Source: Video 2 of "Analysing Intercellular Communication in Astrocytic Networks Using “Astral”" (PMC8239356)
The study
The authors present software that detects and measures calcium events in time-lapse recordings of cultured mouse cortical astrocytes, grown with or without neurons, without drawing regions of interest.

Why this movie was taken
It illustrates an optional preprocessing block for background intensity shifts and motion artifacts. Mean intensity of each frame is matched to the preceding frame; subregions with low variation and high mean signal serve as a reference, and the whole field is shifted by an XY vector calculated from them. Two panels show the same field in greyscale: left, labelled "Original" (input); right, labelled "Motion Correction" (output). Brightness should report a calcium indicator: the study mostly uses GCaMP6f in astrocytes, with Fluo-3 in a subset; which one, and whether neurons or any drug were present, is not stated for this movie. The study's recordings were epifluorescence, 40x, 5 frames per second for 3 min, fields of 560 × 356 µm; whether this applies here is unsure. No clock or scale bar is visible in the frames supplied.

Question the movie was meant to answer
How do image position and brightness behave over time in the input compared with the processed output?

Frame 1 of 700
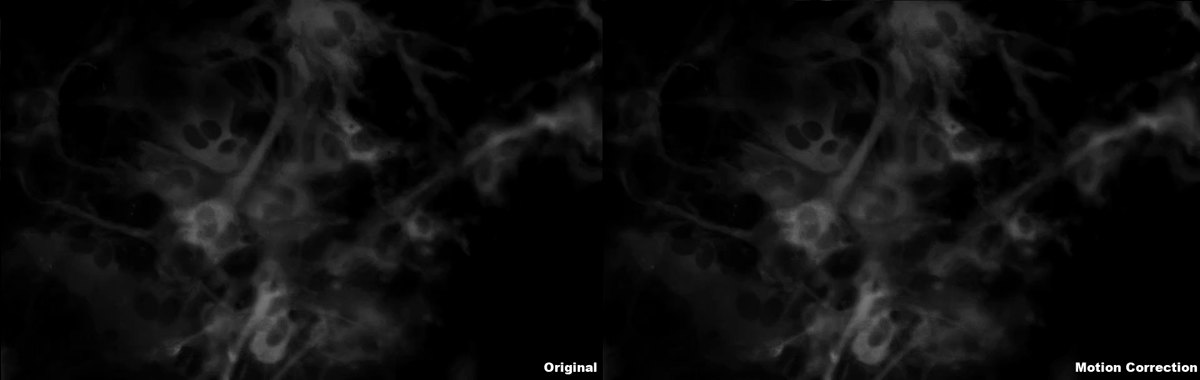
These are cultured mouse cortical astrocytes, forming an overlapping network of cell bodies and processes filled with a calcium indicator. Several somata show a signal-filled cytoplasm around a dark oval, most likely the nucleus. That exclusion fits a cytosolic protein sensor such as GCaMP6f better than Fluo-3, which usually enters nuclei, though it does not settle the matter. One cell near the centre has several dark ovals, which could be multiple nuclei, vacuoles or overlapping neighbours. Thick processes run between the somata, and blurred cells probably lie above or below the focal plane.

In astrocytes generally, calcium rises when IP3 receptors release it from the endoplasmic reticulum, and pumps then clear it over seconds. The signal can pass to neighbours through gap junctions or released ATP. Calcium events therefore brighten cells locally, whereas stage drift or a lamp change affects the whole field together. The correction aims to remove such shared shifts so that they are not mistaken for cell activity.

The network is dim here, with a few brighter somata and processes, and looks the same in both panels. This would suit a largely resting culture, but one frame cannot separate raised calcium from higher indicator content or greater cell thickness.

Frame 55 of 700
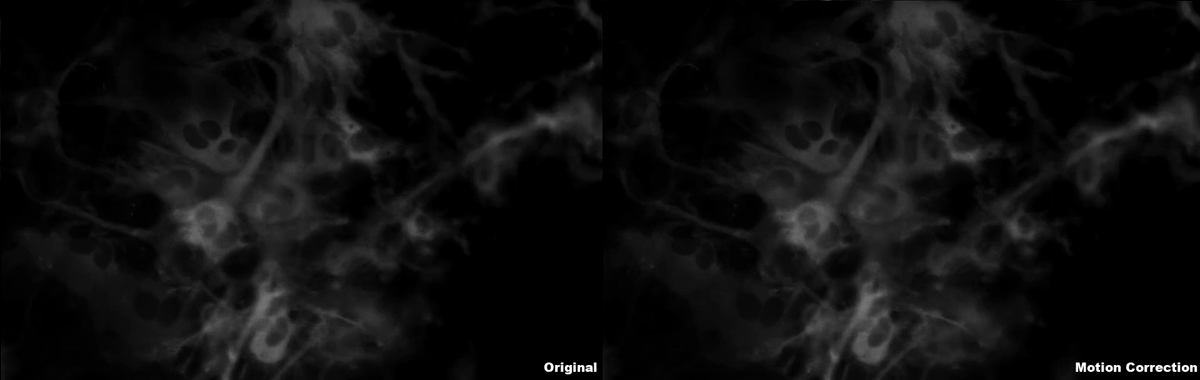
Fine processes around the lower bright soma have probably raised their calcium locally, one after another, while the cell bodies stay near rest. The oblique process on one side flickers around frames 11 and 37, and the forked end of the thick process brightens briefly around 19. A fine side branch beyond the soma is barely visible at first, brightens from about frame 10, peaks around 23 towards its far end, then dims but stays faintly lit. A small process tip beyond the dim soma near the centre also roughly doubles its signal around frames 19–25 and persists. The neighbouring somata hardly change, so neither a whole-cell rise nor a wave through the network is evident.

In other astrocytes, thin processes often signal independently of the soma; their brief local events depend only partly on release from stores, with entry across the membrane also important (PMC5524333). Which source acts here cannot be told. A slight focus shift could also reveal thin processes, but it would not make neighbouring ones flicker at different times.

Both panels show the same brightening and no displacement, so the correction has left these local signals intact.

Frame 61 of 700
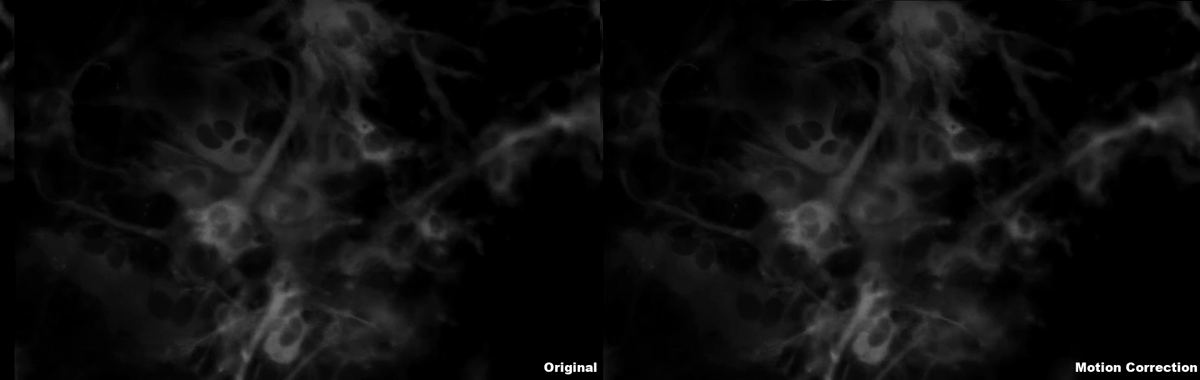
The astrocytes hold their arrangement and their calcium changes little: the whole network is being carried sideways in the input, not crawling. Somata, the dark ovals and the thick processes between cells all move together by the same amount, with no stretching or change of spacing. If the usual field size and frame rate apply, that is roughly 13 µm in about a second, far faster than astrocytes migrate, and living cells would not move in such perfect unison.

The process leaving one side of the field reappears at the opposite edge, so the shift was probably applied digitally rather than caused by the stage.

In the corrected panel the same cells stay in place. A small patch at the rim of the bright central soma brightens briefly, around frames 55–59, and appears at the same cellular site in both panels, so it is probably a real local calcium rise; the rest of that soma stays near rest. The side branch beyond the lower soma and the small tip near the central soma remain faintly lit, and no wave is evident. Measured at fixed positions, the uncorrected shift would bring bright cytoplasm into dark gaps and mimic calcium events.

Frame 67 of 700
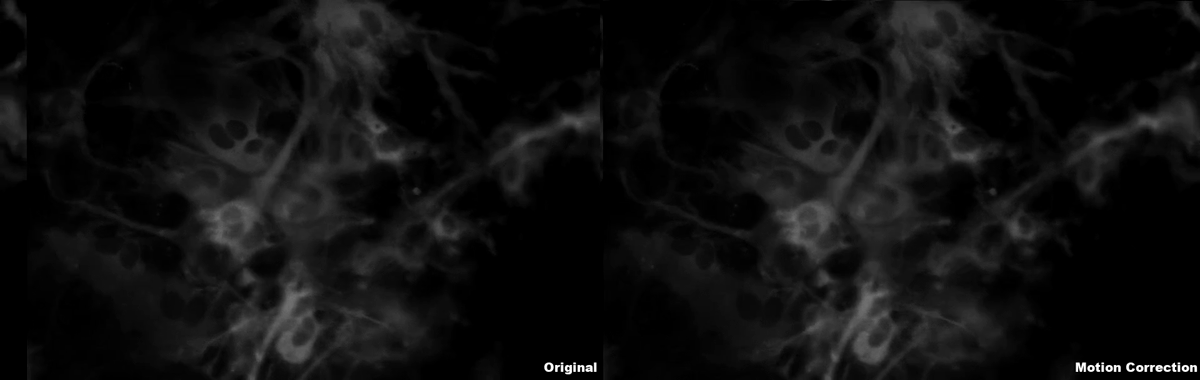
Two small astrocyte compartments probably raise their calcium while the somata stay near rest. A wedge of cytoplasm between dark gaps, just below the bright central soma, lights up within two frames, strengthens in the next and is still lit at the end. Over the same frames, a tiny round spot appears near the ring-shaped soma at the network's edge and also persists. Both appear at the same cellular positions in the corrected panel, so sideways motion did not create them.

No signal travels across the cells between them, so this looks like two separate local events rather than a wave. Brief calcium release or entry confined to a process is a reasonable guess. The spot could be a process tip seen end-on, or a particle drifting into focus.

The input slides further the same way, quickly at first and then more slowly, still without deforming the cells, while the corrected network stays put. The correction removes the shared shift and keeps these local brightenings.

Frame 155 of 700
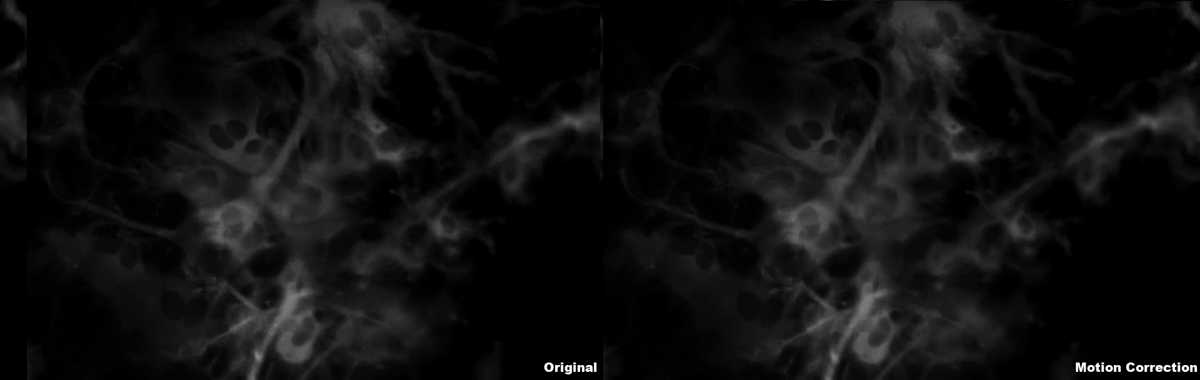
The strongest calcium event so far flares in the far part of the thick process beside the lower bright soma, while the soma barely changes. A compact spot there more than triples its signal between about frames 121 and 131. The oblique process's inner end follows at 133, the narrow extension beyond the fork at 135, and the thin process with the branched tip at 139. That order could mean spread outward from the spot through touching processes, although independent events would look similar. Local store release or calcium entry followed by pumping is a reasonable guess.

The branched tip had already signalled once, peaking around frame 121 and falling back before this second, brighter rise, so its site can fire again within about 18 frames. An arc along the rim of the dim central soma lights briefly at about 121 as well. By 155 the processes have largely dimmed, though the thick-process spot is starting to brighten again.

The earlier wedge and round spot are gone by about frame 82, but the spot flashes again around 129, which favours a reusable process tip over drifting debris. A patch beneath the upper soma cluster stays bright from about 85 to 133, then weakens, with no visible wave linking it to the lower events.

The input stays at its displaced position, and both panels show these rises at the same cellular sites, so motion does not explain them.

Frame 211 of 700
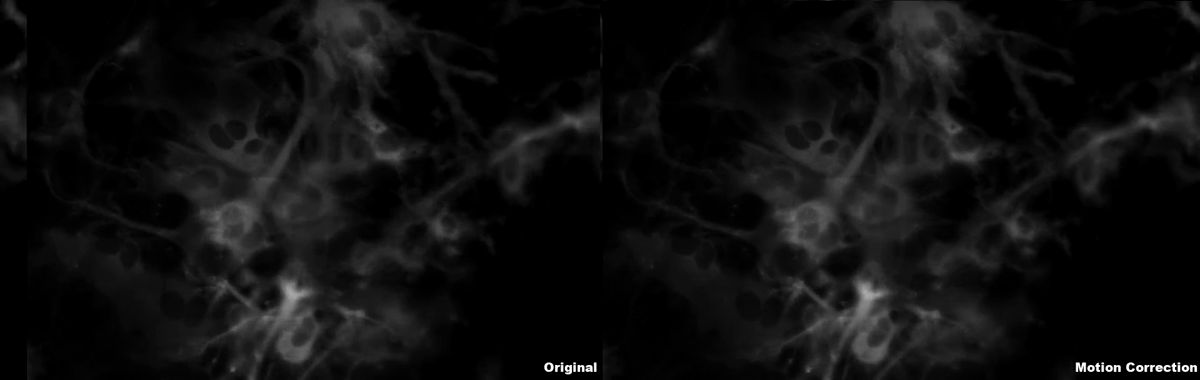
Calcium signalling continues as brief local events in separate astrocyte processes, and by the end a strong one is developing around the lower bright soma. The fork's outer prong flickers around frame 199, and the base of the fork then brightens abruptly between about 209 and 211. A thin side branch beyond that soma lights up at about the same time. The soma itself changes little, so calcium probably rises within the processes; whether the branch belongs to the same cell or a neighbour cannot be told.

Earlier, the spot near the far end of the thick process flares again, peaking around frame 162 and fading by 174, almost as strongly as its flare about 30 frames before, so this site can recharge and fire again quickly. A branched process meeting the long process at the network's edge rises more than tenfold over its dark surroundings around 187–189 and is nearly dark again by 203. That recovery would take about three seconds at the usual frame rate, which fits brief entry or release followed by rapid clearance. A small patch on the thin arc of process at the far side of the network brightens around 207.

No wave visibly links these sites. The input holds its displaced position, and both panels show the same events.

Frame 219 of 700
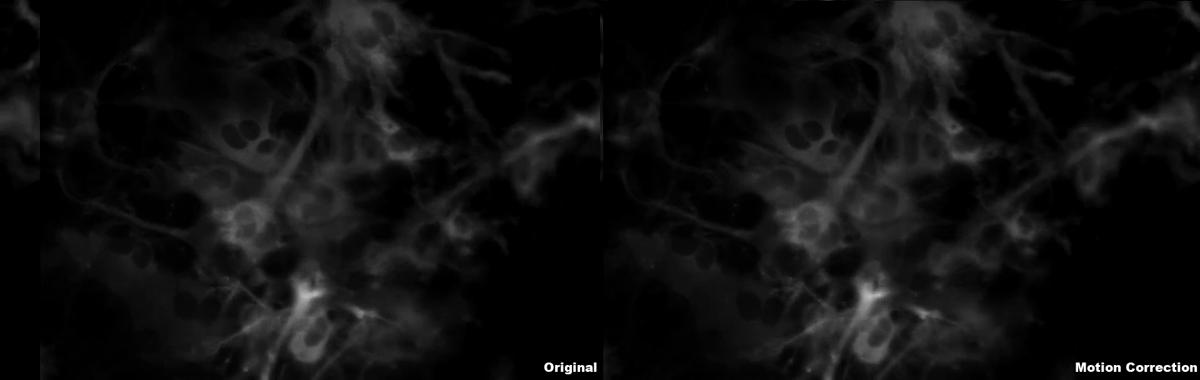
The calcium event beside the lower bright soma peaks in the forked end of the thick process and then starts to decline. The fork brightens sharply by frame 212, peaks around 215 and is dimmer by 219, when its outer prong just beyond the tip lights up. Calcium may be spreading outward into that fine prong, or a touching process may be responding separately. The side branch beyond the soma peaks later, its segment nearer the soma strengthening around frames 216–219. The wedge of cytoplasm below the bright central soma also has a small rise around 213–215. The soma barely changes, so the rise probably remains in the processes, with local release or entry giving way to pumping. The thin process with the branched tip dims, as does the patch on the thin arc of process, while the oblique process is beginning a slight rise.

The input slides again in the same direction, by roughly 12 µm if the usual field size applies, carrying all cells together without deformation. The corrected network stays in place and shows the same staggered rises, so sliding did not create them.

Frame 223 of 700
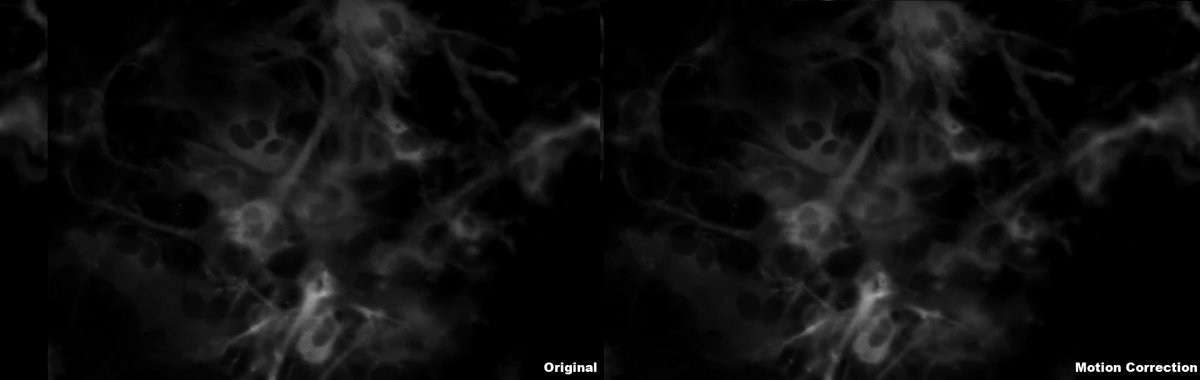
Calcium is now falling in the base of the fork while it holds up in the fork's outer prong, so the event beside the lower bright soma is probably shifting outward as well as decaying. The prong brightens by frame 220, outlining a small dark gap, and is still lit at 223 as the fork's base and shaft dim. This modestly supports the earlier idea of spread into the fine extension, although a touching process could still be responding separately.

The oblique process on the soma's other side, which had dimmed, brightens again by 220 and is brighter at 223, while the side branch beyond the soma fades. The soma stays nearly steady. These neighbouring processes therefore rise and fall out of step, which suggests separate calcium release or entry sites, each followed by clearance, rather than one whole-cell rise.

The input slides roughly 7 µm further if the usual field size applies, without deforming the cells. The corrected panel holds position and shows the same opposing changes, so motion does not explain them.

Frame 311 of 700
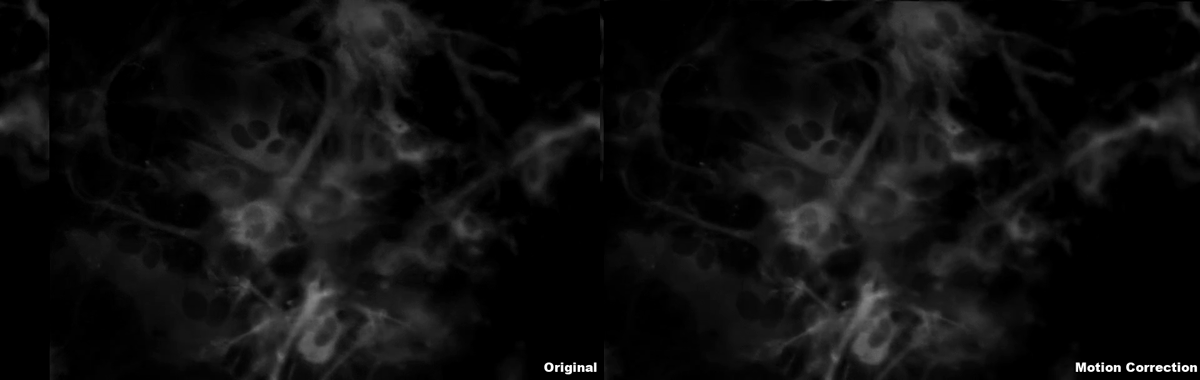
A broad, flat stretch of astrocyte cytoplasm, roughly 120 µm from the lower bright soma if the usual field size applies, now has its own calcium rise, the first sheet-like event rather than one confined to a process. It starts at a focus around frames 245–247 and glows around several dark ovals by 251–255, its margins lagging the focus by about six frames over some 30–40 µm. It is nearly back to baseline by 267. Calcium therefore seems to spread outward within this thin cell and then be pumped away; store release recruited along the way is a reasonable guess. Neighbouring somata do not follow, so it does not become a wave through the network.

The forked process nears baseline around 239, with its outer prong fading too, rises modestly around 247 as the sheet lights, then brightens strongly around 279 and declines by 296. The far part of the thick process also brightens around 229–235. The oblique process fades by about 245–252 and partly returns around 287. Such repeats suggest that these sites can refill or reset and signal again. The side branch beyond the soma stays bright at one point from about 283 to 305, longer than most events here.

The input slides about 2 µm more by frame 225 and then holds. Both panels show the same events, so the correction preserves even this broad transient.

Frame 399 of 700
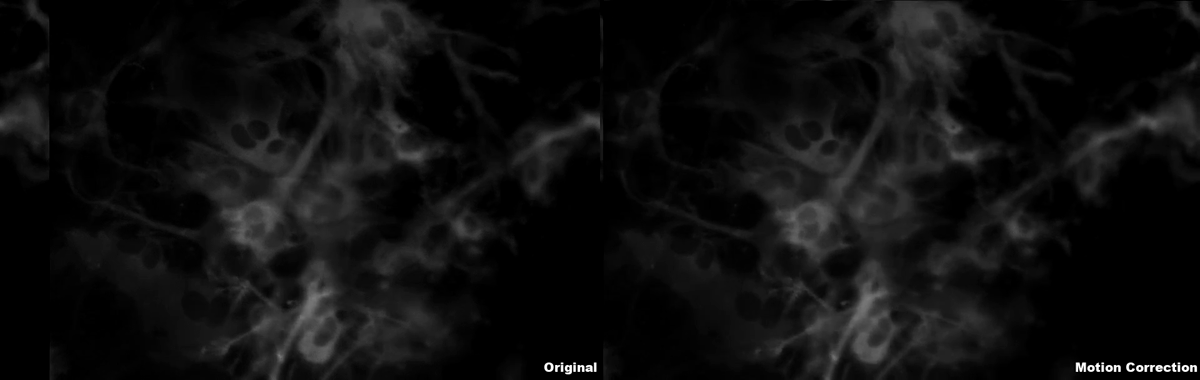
The strongest event of this interval erupts beside the upper soma cluster, far from the usual active site. A compact patch of cytoplasm there lights up from about frame 325, peaks near 331 at roughly four times its resting signal, extends toward the cluster over the next few frames, and fades by about 345. Local release spreading through a process or thin cell edge, followed by pumping, is a reasonable guess.

The processes around the lower bright soma then rise in quick succession rather than exactly together. The oblique process and the wedge below the bright central soma peak around 335, the side branch beyond the soma around 339, the fork's outer prong around 343 and the fork's base at 347. Near-coincidence on opposite sides of a soma that barely changes could reflect a shared trigger, such as a transmitter reaching several processes, or chance overlap; the roughly 300 µm gap shows no visible signal crossing from the upper event. Here the prong leads the base, so calcium does not always run outward along the fork. The fork's base flares again near 363.

The foot of the thick arching process, near the central somata, brightens around 323–326, 351 and 387. The thin process with the branched tip lights along its shaft at 383 and fades by 395, so this site can signal again.

The input holds its displaced position, and both panels show the same events.

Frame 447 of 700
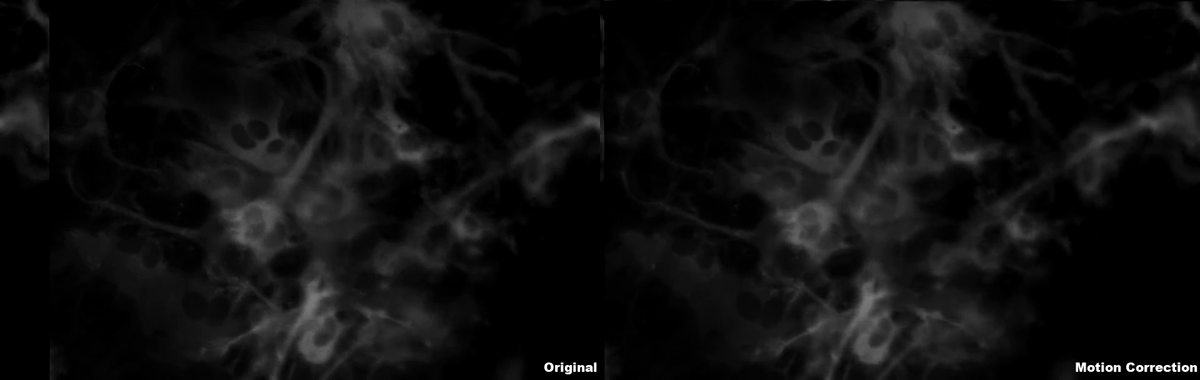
Calcium rises pass in staggered order through the processes around the lower bright soma, which itself barely changes. The thin process with the branched tip brightens again along its shaft by frames 407–409. The oblique process it meets brightens from about 409, peaks near its inner end at 425–427 and stays lit through 431, while the thin shaft weakens. That order could mean spread across their contact, through gap junctions or released ATP, but independent events would look similar.

The fork's tip flares at 423–427, together with the wedge of cytoplasm below the bright central soma, and by 431 the signal reaches the narrow extension just beyond the tip, before both fade by 439. This again favours outward spread within the fork, probably by release or entry recruited along the process. The side branch beyond the soma lights at a small point from 431, peaks there around 433–435, and the glow then moves to its segment nearer the soma by about 441, fading but still visible at 447. The full sequence takes about eight seconds at the usual frame rate, too patchy to call a wave.

The input holds its displaced position, and both panels show the same sequence.

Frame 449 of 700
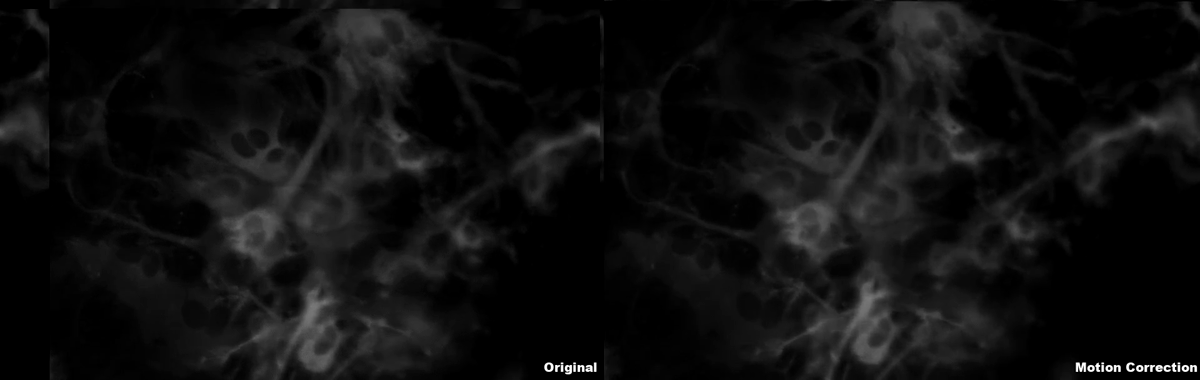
The astrocytes' calcium hardly changes over these two frames; instead, the whole network in the input jumps along a new axis, at right angles to the earlier sideways slides. The dark ovals of the central cell, the bright central soma and the fork beside the lower soma all move together by the same amount, mostly within a single frame. If the usual field size applies, that is roughly 8 µm, and no process bends or stretches, so neither crawling nor contraction explains it. A strip of the network's lower margin reappears along the opposite edge, which again suggests that the shift was added digitally.

The side branch beyond the lower soma remains lit much as before, and no new soma or process rise is evident. About 0.4 seconds at the usual frame rate is short for a calcium transient that clears over seconds. The corrected network stays in place with the same brightness pattern, so the correction handles displacement along both axes.

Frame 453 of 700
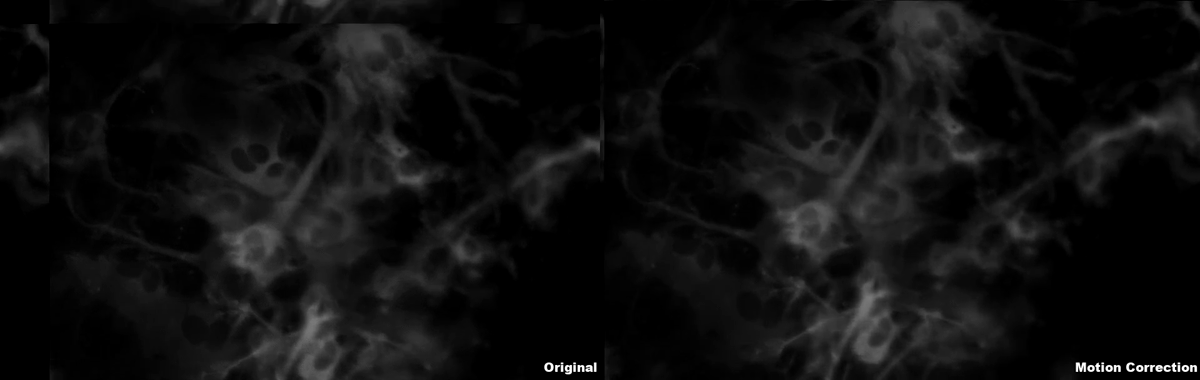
Calcium probably begins to rise in the thin process with the branched tip near the lower bright soma, while the cell bodies stay near rest. The tip is faint at frame 449, clearer by 451 and still lit at 453. The side branch beyond the soma weakens slightly over the same frames, as expected if pumping is clearing its earlier rise. Both changes are small, but the corrected panel shows them at the same cellular sites. The tip has signalled before, so a reusable local release or entry site is a reasonable guess.

The whole network in the input slides further along the new axis in at least two steps. That adds roughly 14 µm by frame 453 if the usual field size applies, with no change in cell shape or spacing. The lower soma is now partly cut off and reappears at the opposite edge, yet it stays complete and in place after correction, so the shift lost no cell signal.

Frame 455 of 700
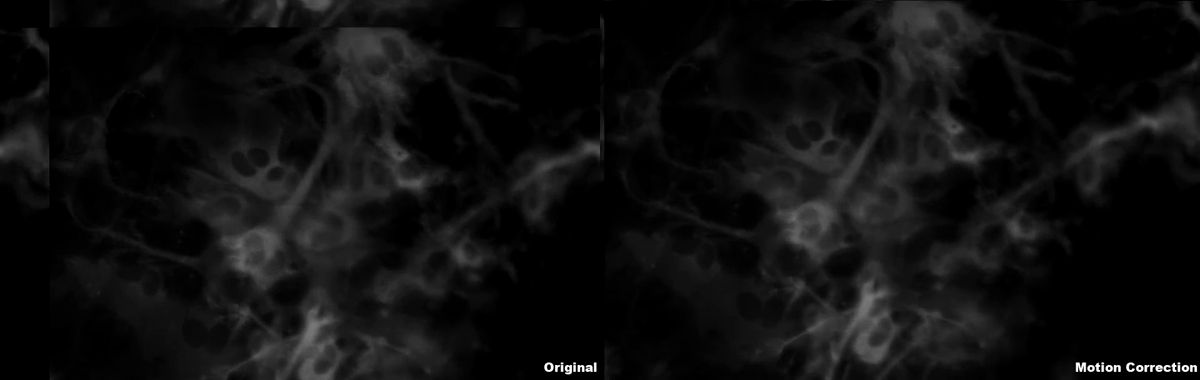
The astrocytes' calcium stays essentially unchanged over these two frames, about 0.4 seconds at the usual frame rate. The branched tip of the thin process near the lower bright soma remains lit at about the same level, so its small rise has held but has neither grown nor spread visibly to the oblique process or the fork. A brief plateau between calcium release or entry and pumping would look like this, although so short an interval cannot distinguish it from a slow rise or decay. The somata stay near rest.

The network in the input slides another 3–4 µm or so along the same axis, if the usual field size applies, with the dark ovals, central soma and fork keeping their shapes and spacing. The corrected network stays in place with the same resting pattern, so this movement reflects no cell activity.

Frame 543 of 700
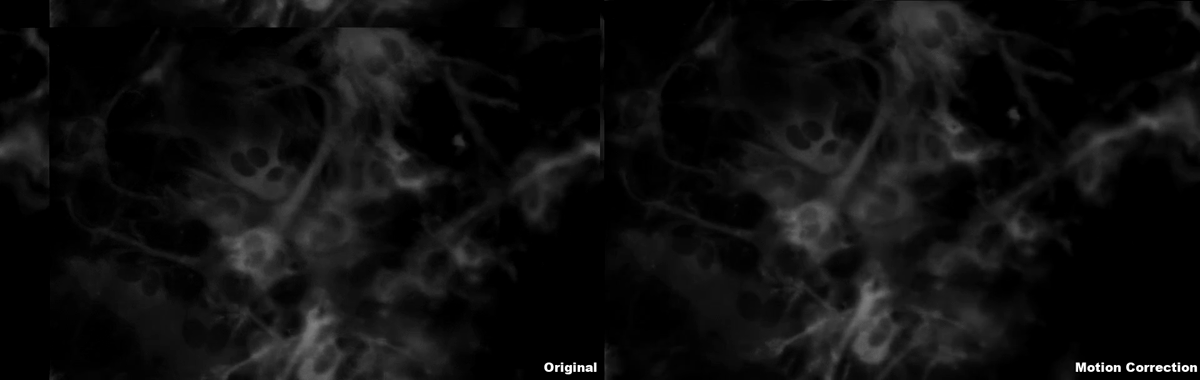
Calcium signalling remains confined to scattered astrocyte processes, and after a quiet spell it returns with a strong flare in the fork beside the lower bright soma. The fork's tip and the thick process brighten around frames 463–471 and are near baseline by 484. A small part of the ring-like cytoplasm under the long process at the network's edge flashes around 491, while the fork area stays quiet to 499.

The next bout then runs in sequence. The side branch beyond the soma peaks around 507, the branched tip and the wedge beside it around 511, the fork's tip and narrow extension at 519, and the oblique process around 523–527. The fork's tip nearly triples its signal and is largely recovered by 531, about two to three seconds after its peak at the usual frame rate. The soma between these processes is almost unchanged. A staggered order on both sides of it resembles the earlier bouts, so spread between touching processes or a shared transmitter trigger is possible, as is chance.

Activity then appears elsewhere. A small isolated spot in the dark gap beside the branching processes near the upper soma cluster rises from about 531 and is bright by 543, and a patch on the thin arc of process at the network's far side also brightens. The spot could be a process tip raising its calcium or a particle drifting into focus.

The input holds its displaced position, and both panels show these events at the same cellular sites.

